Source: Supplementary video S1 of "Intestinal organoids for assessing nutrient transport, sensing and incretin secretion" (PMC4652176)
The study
The authors culture organoids from mouse small intestine, from wild-type mice and mice lacking single nutrient transporters, and test them as an in vitro model for nutrient and drug transport, nutrient sensing, gut hormone secretion and live imaging of signalling inside cells.

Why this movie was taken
It accompanies the description of the culture method. Crypts are isolated from the proximal small intestine (duodenum side) with EDTA and shaking, passed through a 70 µm strainer, embedded in Matrigel and given crypt culture medium with EGF, R-Spondin 1 and Noggin. The file caption gives only the video number; the match rests on the text and the long time course. Single panel, greyscale, apparently transmitted light, no fluorescent marker. The genotype and the time since plating are not stated. The printed clock runs from 06.11.2014 12:52:41 to 07.11.2014 23:52:41, 35 h in all; the frame interval is not stated. Scale bar 100 µm.

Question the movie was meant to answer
What happens to the isolated crypt material in Matrigel over this period, in shape, size and position, and do all pieces behave alike?

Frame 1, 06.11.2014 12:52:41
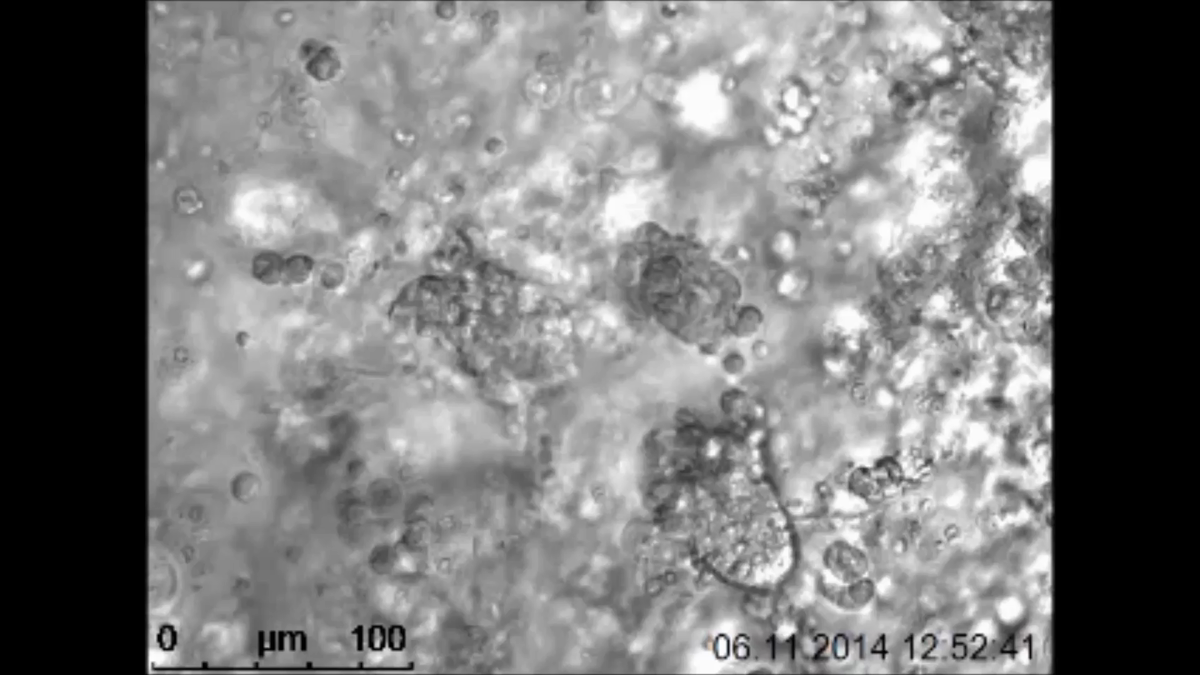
The mouse small-intestinal crypt is a blind epithelial pocket whose base holds Lgr5 stem cells wedged between granule-filled Paneth cells, with dividing progeny above. In the gut, Wnt and Notch signals keep the base proliferative while daughters move up and differentiate. Here Matrigel replaces the basement membrane, R-Spondin amplifies Wnt signalling, Noggin blocks BMP and EGF drives division. In other cultures, crypts with a living base typically seal their torn end, round up around a lumen and later bud. The movie tests which pieces do so over 35 h.

At this point the tissue is still a mixed set of fragments, with no clear cyst or bud. The lowest large piece keeps crypt architecture: a U-shaped pocket about 50 µm wide, with a smooth, continuous edge around its blind end and a ragged, dark opposite end, probably where it tore from the villus. Its bright granular interior may be Paneth granules or shed cells; unlabelled light cannot decide. A compact oval piece above it looks cohesive, whereas the larger neighbour beside that is ragged and loosely bounded. Rounded single cells, roughly 10 µm across, and dense debris surround them; many have probably lost epithelial contact and may die by anoikis.

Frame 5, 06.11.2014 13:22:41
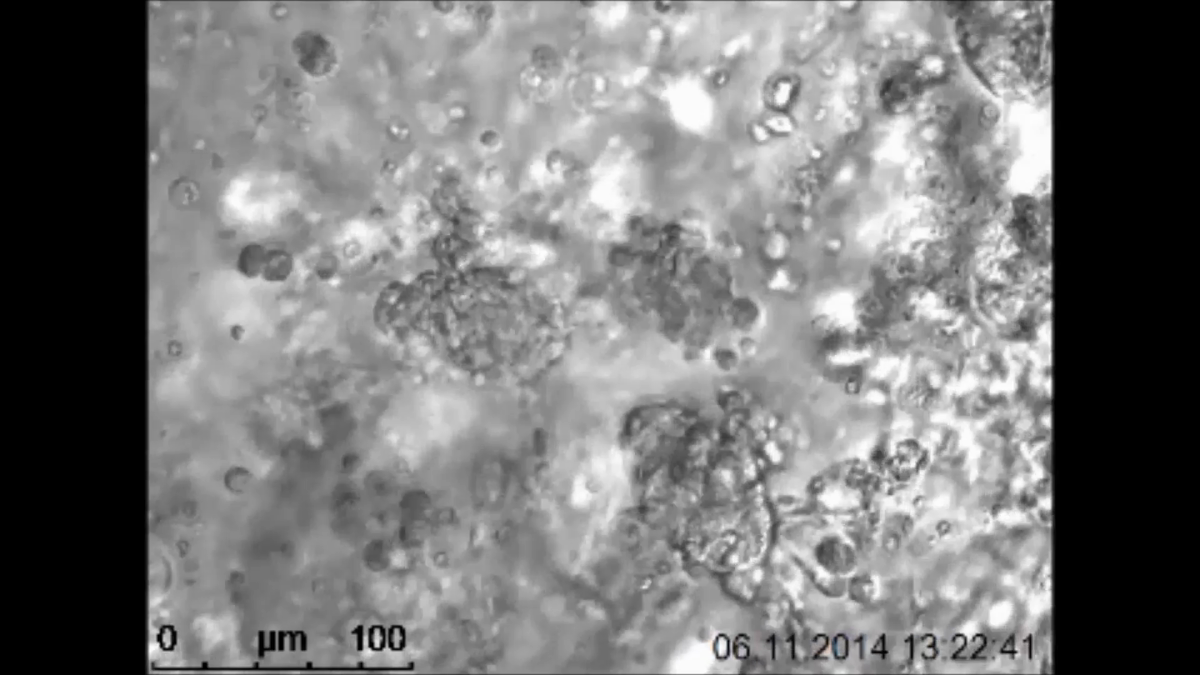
The fragments are probably remodelling through contraction and adhesion rather than growing: 30 min is far too short for division to add much tissue, since crypt cells typically cycle in half a day or more. The formerly ragged piece has become a compact, lumpy oval with loose cells clustered on one side. Cortical actomyosin tension and cadherin contacts could pull connected cells together this way while poorly attached ones are left outside.

The U-shaped crypt has lost much of its smooth outline. Its blind end looks narrower and folded, and its interior coarser, consistent with contraction after loss of native matrix support, or with early damage. At its torn end a thin, curved contour now bulges out on one side, either a sheet starting to close or an existing lobe coming into focus. The other oval now looks lobed and less cohesive, so my earlier ranking of these two neighbours was premature.

A smooth-edged epithelial piece has also come into view at the upper right edge. Neighbouring cells shift and change sharpness too, so gel settling or a focus change may account for part of this. No piece shows a definite sealed lumen.

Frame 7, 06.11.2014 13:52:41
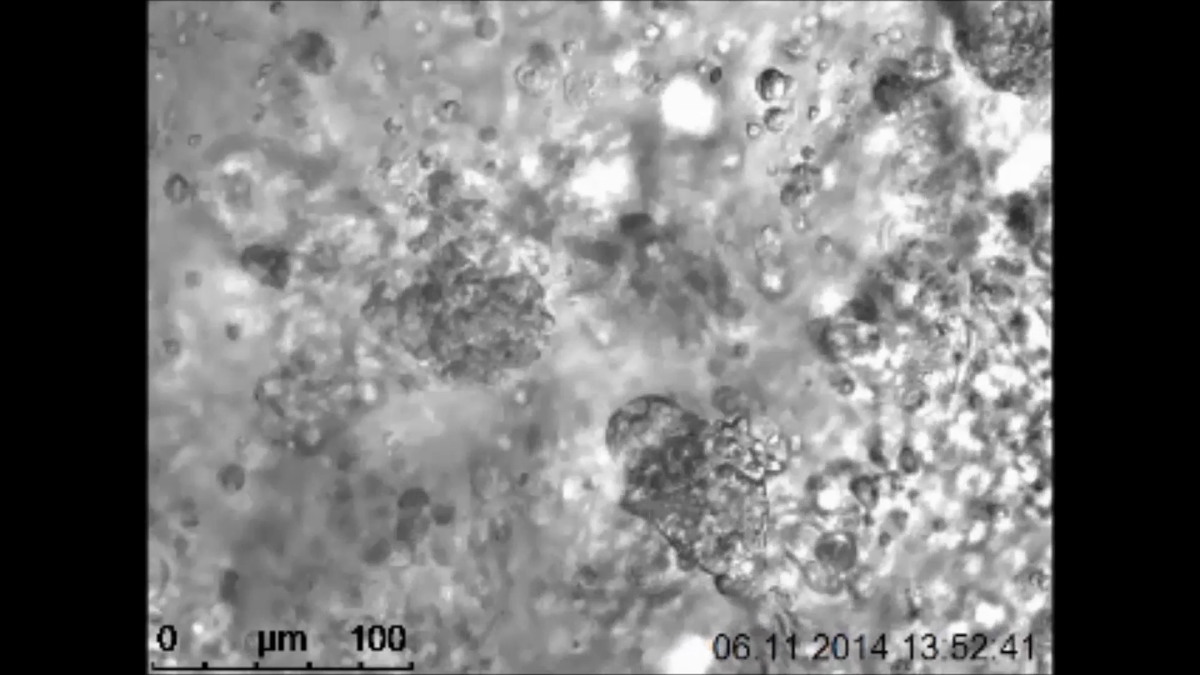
The epithelium of the lower crypt is probably closing over its torn end: the faint curved contour of 13:22 has become a smooth, thin-edged dome, nearly 40 µm across, that caps the end that was ragged at the start, while refractile round cells sit clustered to one side. Junction-linked cells can draw a free edge shut by actomyosin contraction within an hour or so, leaving damaged cells outside. The dome may hold a first lumen, but its clear interior could also be a fold or a swollen bleb. Rotation, or a different optical plane through a lobe that was already there, could also bring this contour into view. The opposite end now tapers to a point, so my reading of early damage looks less likely, and which end is the crypt base is uncertain.

The left-hand oval has become rounder and more compact, supporting contraction and adhesion, although it shows no lumen. Its neighbour has blurred, probably by leaving the focal plane, so its fate cannot be judged. No fragment shows clear growth.

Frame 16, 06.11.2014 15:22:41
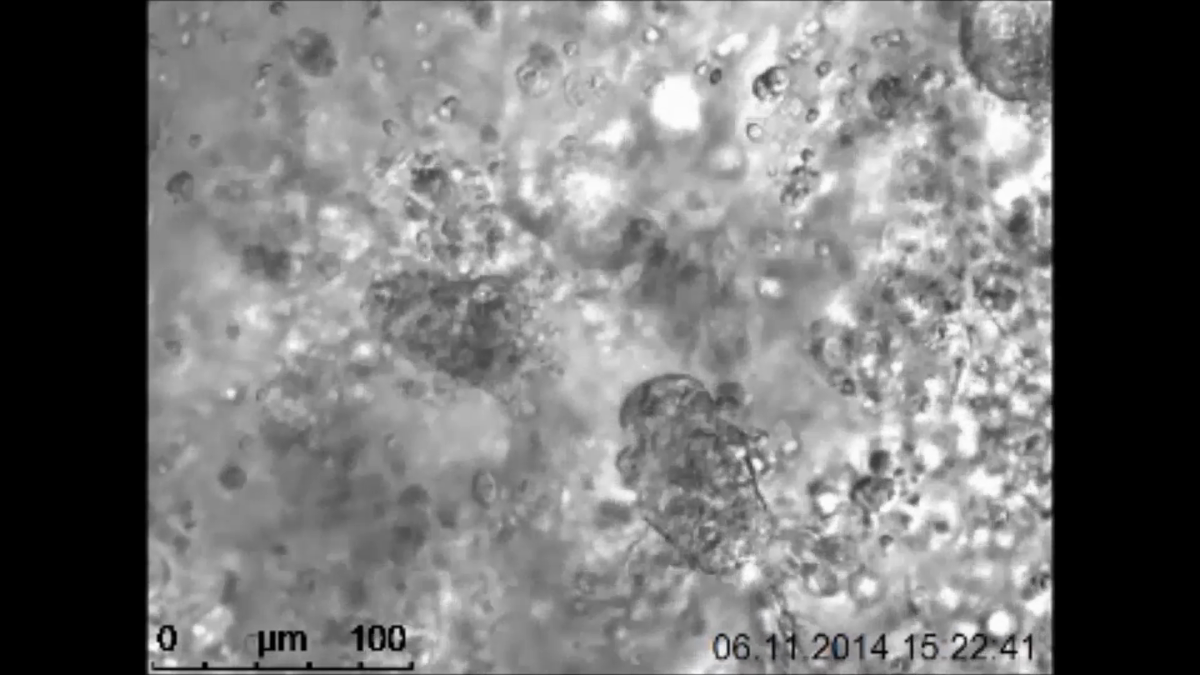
The lower crypt is consolidating into one rounded epithelial body rather than growing. Over 90 min its pointed end has become blunt and the dome has joined the body beneath it, leaving an oval roughly 60 by 75 µm. Cortical tension acting through cell junctions probably drives this. Fewer refractile cells sit along its flank; they may have been shed, folded in or lost from focus. The dome persists, which makes a transient bleb less likely, but its interior is now textured and still not a proven lumen.

The piece at the upper right edge has changed from an irregular outline to a smooth arc, as expected if its epithelium is rounding up and sealing.

The left-hand piece differs: its compact oval has become a smaller, darker wedge with granular fragments along one side and loose round cells above. My earlier reading of lasting compaction now looks doubtful; it may be shedding dying cells, although blur hides part of its edge. The pieces are therefore beginning to diverge.

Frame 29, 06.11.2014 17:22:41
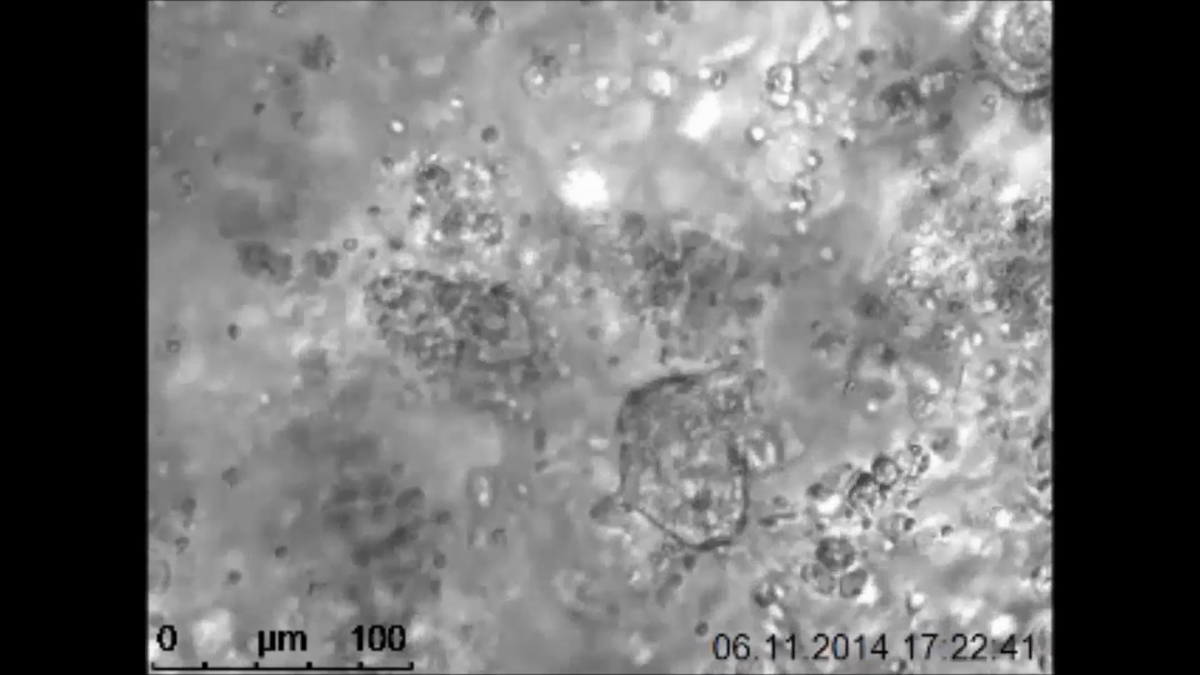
The lower crypt is probably sealing into one continuous epithelial sheet. Its dome has lost its separate boundary, merging with the body by about 16:22, and a thin, nearly unbroken edge then appeared around the flanks and bottom. Cells in such a sheet would share tension through their junctions and draw the outline taut. The body is now roughly 50 by 70 µm, slightly smaller than before, so this is compaction and reshaping, not growth. Its paler, granular interior could mean fluid or shed cells in an early lumen, but also an optical section through the wall.

The upper-right piece now shows concentric contours around a bright centre, suggesting a wall around a lumen, although focus shifts between time points.

The middle oval, coming back into focus from 15:52, no longer has an edge of its own: it is a loose spray of small clumps, so it has probably fallen apart rather than merely blurred. The left-hand piece remains a lumpy aggregate of round cells; a lobe about 20 µm across at its right end has a thin curved edge, but most of its margin does not. It has not shrunk further, so my reading of progressive shedding was premature; weak cohesion fits better.

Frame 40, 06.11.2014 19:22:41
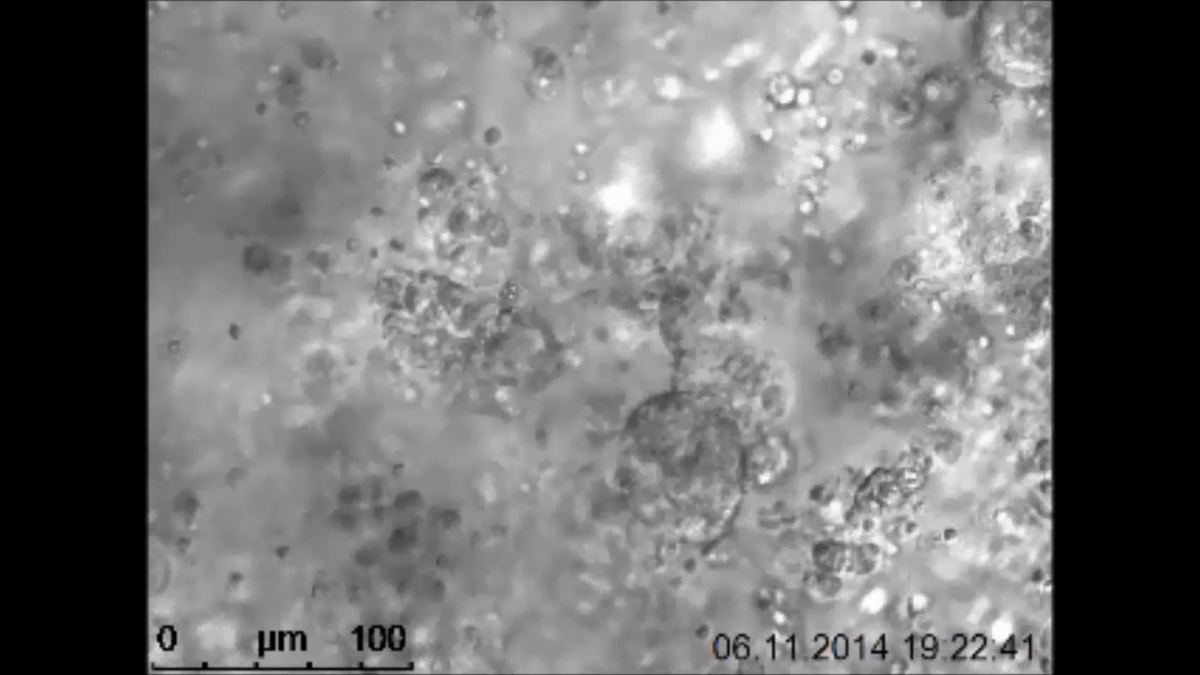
The lower crypt's epithelium is still rounding up by shortening. Its angular upper shoulder became a smooth convex arc, mostly within the first half hour, as expected if junction-linked cortical tension is evening out along a joined sheet. The body stays close to 50 µm wide while its length falls from nearly 70 to about 60 µm, so it is becoming smaller in outline, through compaction, shedding or tilting, rather than growing. The lower margin, nearly unbroken earlier, has become partly indistinct. Focus shifts could explain this and part of the shortening, but complete sealing is unproven, and the darker, textured interior makes my suggestion of an early lumen weaker.

A small cluster of rounded cells persists on the right flank, outside the smooth edge. These cells were probably excluded as the sheet tightened, though a small attached epithelial fold is possible. More granular cells now lie above it, and a dark strand runs from the apex to the remains of the middle oval; whether these cells were shed or came into focus is unclear.

The left-hand piece looks looser, with separate round cells and gaps, which supports weak cohesion. The upper-right piece keeps its smooth, thick rim and bright centre, so it remains the best candidate for a cyst.

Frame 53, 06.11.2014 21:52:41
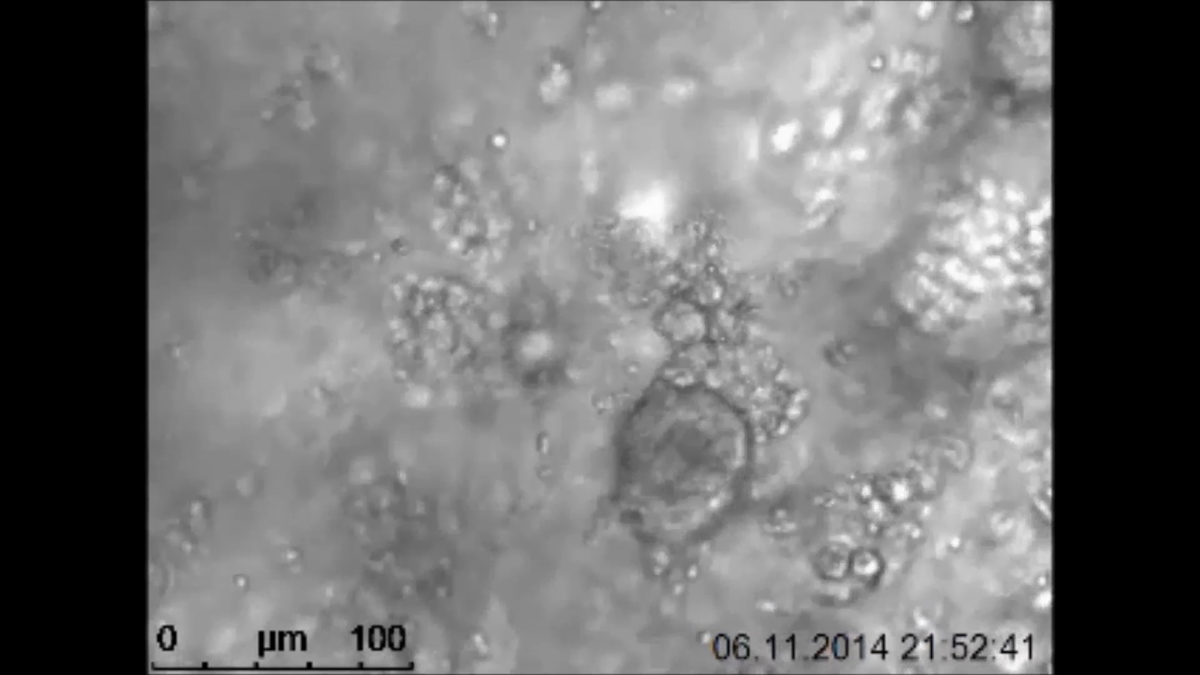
The lower crypt's epithelium has probably closed all the way round. Its body gained an almost unbroken outline by 20:22 and kept it afterwards, so the indistinct lower margin I noted last time was more likely a focal effect than a gap. By 21:52 a dark rim encloses a paler band and a darker, textured centre. This could be a cell layer around a lumen filling with shed cells, which in other intestinal organoids collect inside and look dark, but an oblique section through a solid body could look similar. At about 50 by 60 µm, it still shows no clear net growth.

The small cluster on its right flank is no longer distinct after about 20:22; absorption, detachment and focus loss all remain possible. Rounded cells now crowd above the body, outside its edge, while the left-hand piece remains a granular aggregate without a smooth wall. The focal plane has shifted, so the upper-right cyst candidate, now blurred, cannot be judged.

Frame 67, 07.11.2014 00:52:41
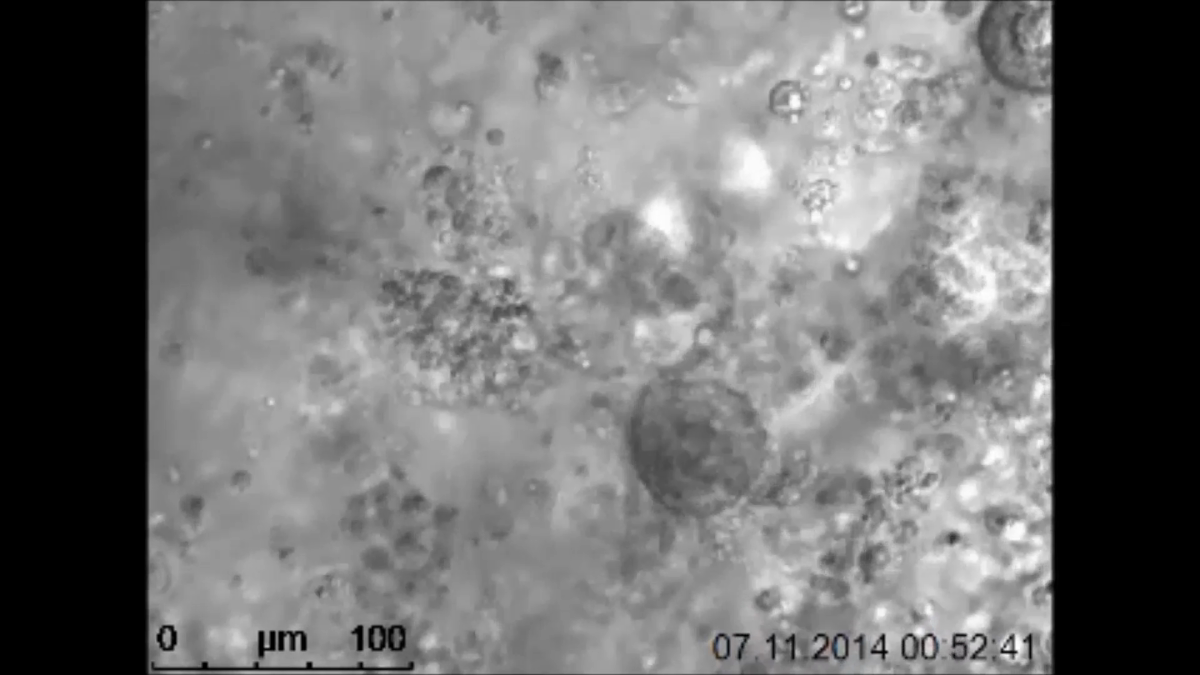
The lower crypt's epithelium is closing its lower end and becoming rounder, but it is not yet a sphere. That end is still ragged and poorly bounded through 23:22, then joins a smooth arc by 00:22, when the body measures about 50 by 62 µm. My claim that it was closed by 20:22 was therefore probably premature, although the focal plane also moved. At 00:52 it looks nearly round, about 52 by 55 µm, but its top is blurred at that moment and the whole field has changed focus, so part of this roundness may be optical. Junction-linked tension around a continuous sheet would favour the rounding, and the size still indicates reshaping rather than net growth. The mottled interior no longer shows a pale band around a darker centre, so the evidence for a lumen there is weaker; we may be looking through its near wall. Among the cells crowded above the apex, a thin-walled, ring-like body about 9 µm across stands clear of the epithelium from 00:22, probably a swollen, shed cell.

The upper-right piece, back in focus, has a smooth dark rim roughly 15 µm thick around a bright, granular centre. That thickness suits one layer of columnar epithelium around a lumen, possibly containing shed cells, and strengthens the cyst reading.

The left-hand aggregate remains lumpy, with no enclosing epithelial edge, so the pieces are not behaving alike.

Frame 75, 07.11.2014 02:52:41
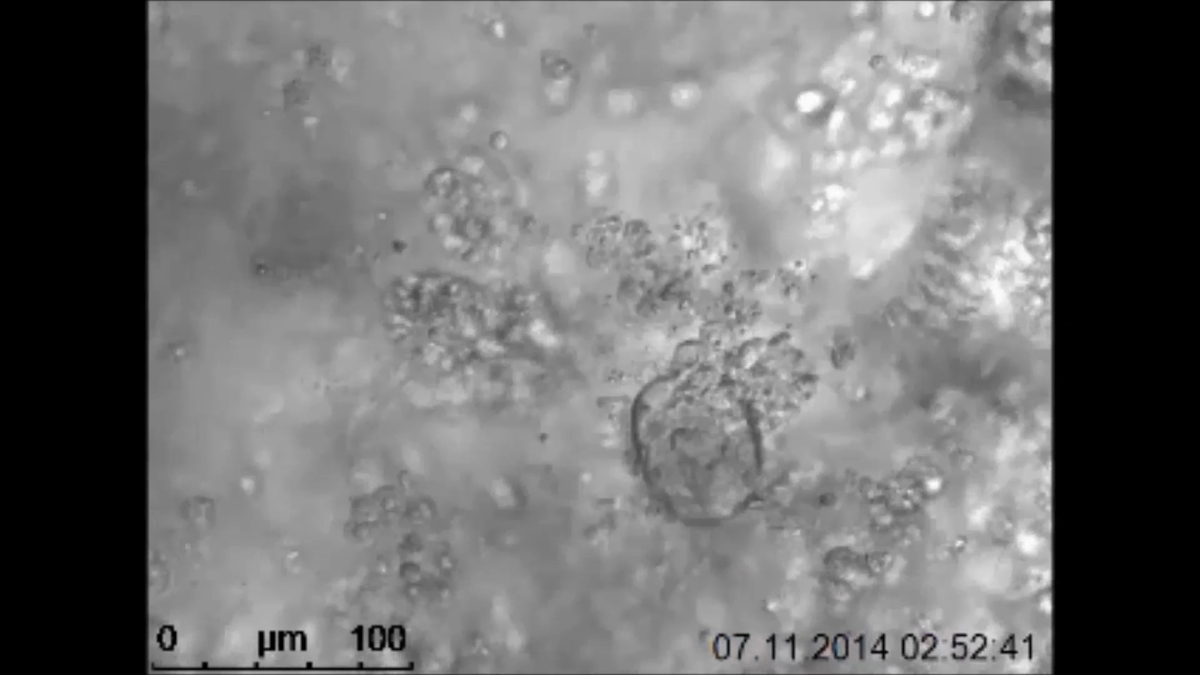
The lower crypt's epithelium keeps its tension-rounded form without net growth, about 50 by 60 µm, but whether it is sealed at the upper end is open again. A continuous smooth edge surrounds it at 02:22. By 02:52 the flanks and base remain sharply bounded, while clustered granular, rounded cells interrupt the upper margin. They may be dying cells excluded as the sheet tightened and now lying over it, or cells leaving through a gap. The whole field changed focus after 01:22, so these are probably the cells noted above the body at 21:52, seen again rather than newly shed. My reading of complete closure at 00:52 therefore holds only for that optical plane.

The paler interior, with irregular internal contours, could be a small lumen or simply folded cell borders.

The left-hand aggregate remains granular without an enclosing sheet, again supporting weak cohesion. The upper-right cyst candidate has blurred, so its apparent change is uninformative.

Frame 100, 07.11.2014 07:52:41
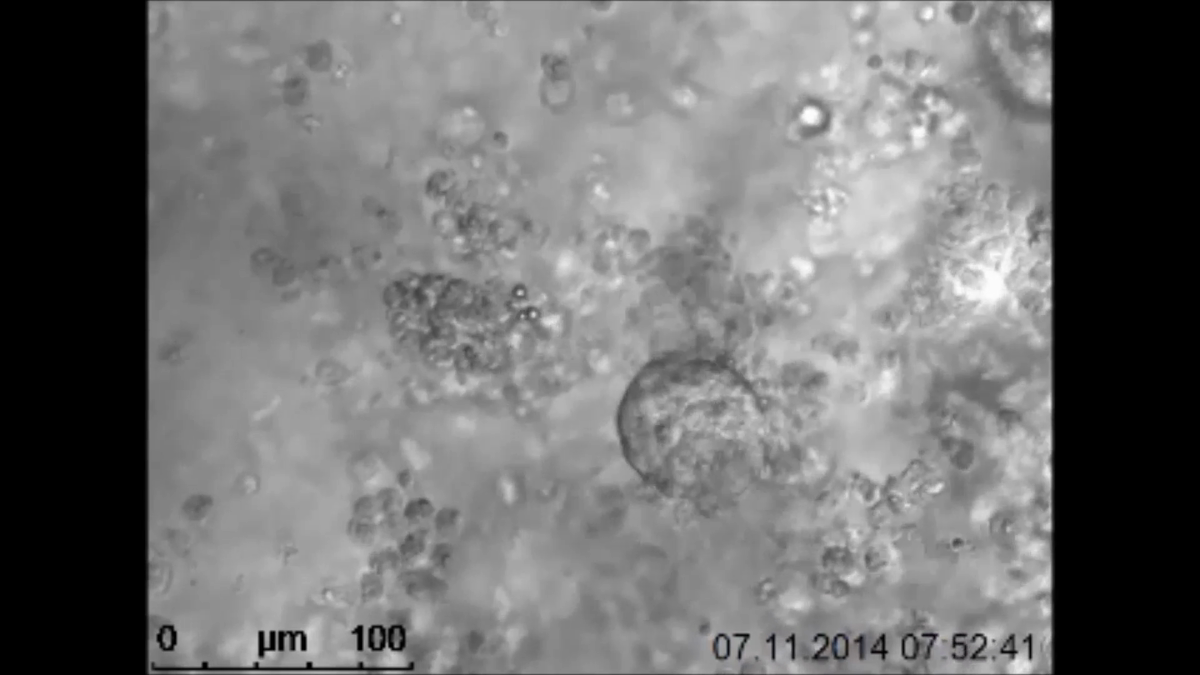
The lower crypt's epithelium is pulling into a rounder, tauter sheet. By 03:22 its smooth edge runs unbroken beneath the crowded cells at its upper end, so these were lying outside rather than escaping through a gap, and my doubt about closure there can be dropped. A thin-walled ring about 10 µm across sits on the apex at 03:22 and 04:22 but stands clear of it at 03:52 and 04:52, while the sheet beneath stays smooth. It resembles the ring already seen beyond the apex at 00:22, so it is more likely a swollen, shed cell or bleb lying outside than a bulge of the sheet. The body widens gradually from about 50 to 58 µm while its length stays near 60 µm, so an oval about 1.3 times longer than wide becomes nearly round, and its outline encloses only slightly more area. Even tension in a closed sheet would make it spherical; fluid secretion into a lumen or early division could add volume, but tilting of the oval could explain much of the change. By 07:52 its lower-right edge dissolves into granular material, from either shedding or a focal shift, and no lumen is resolved.

The upper-right piece keeps its thick smooth rim around a bright centre, though softly focused. The left-hand aggregate and scattered round cells still form no enclosing epithelium.

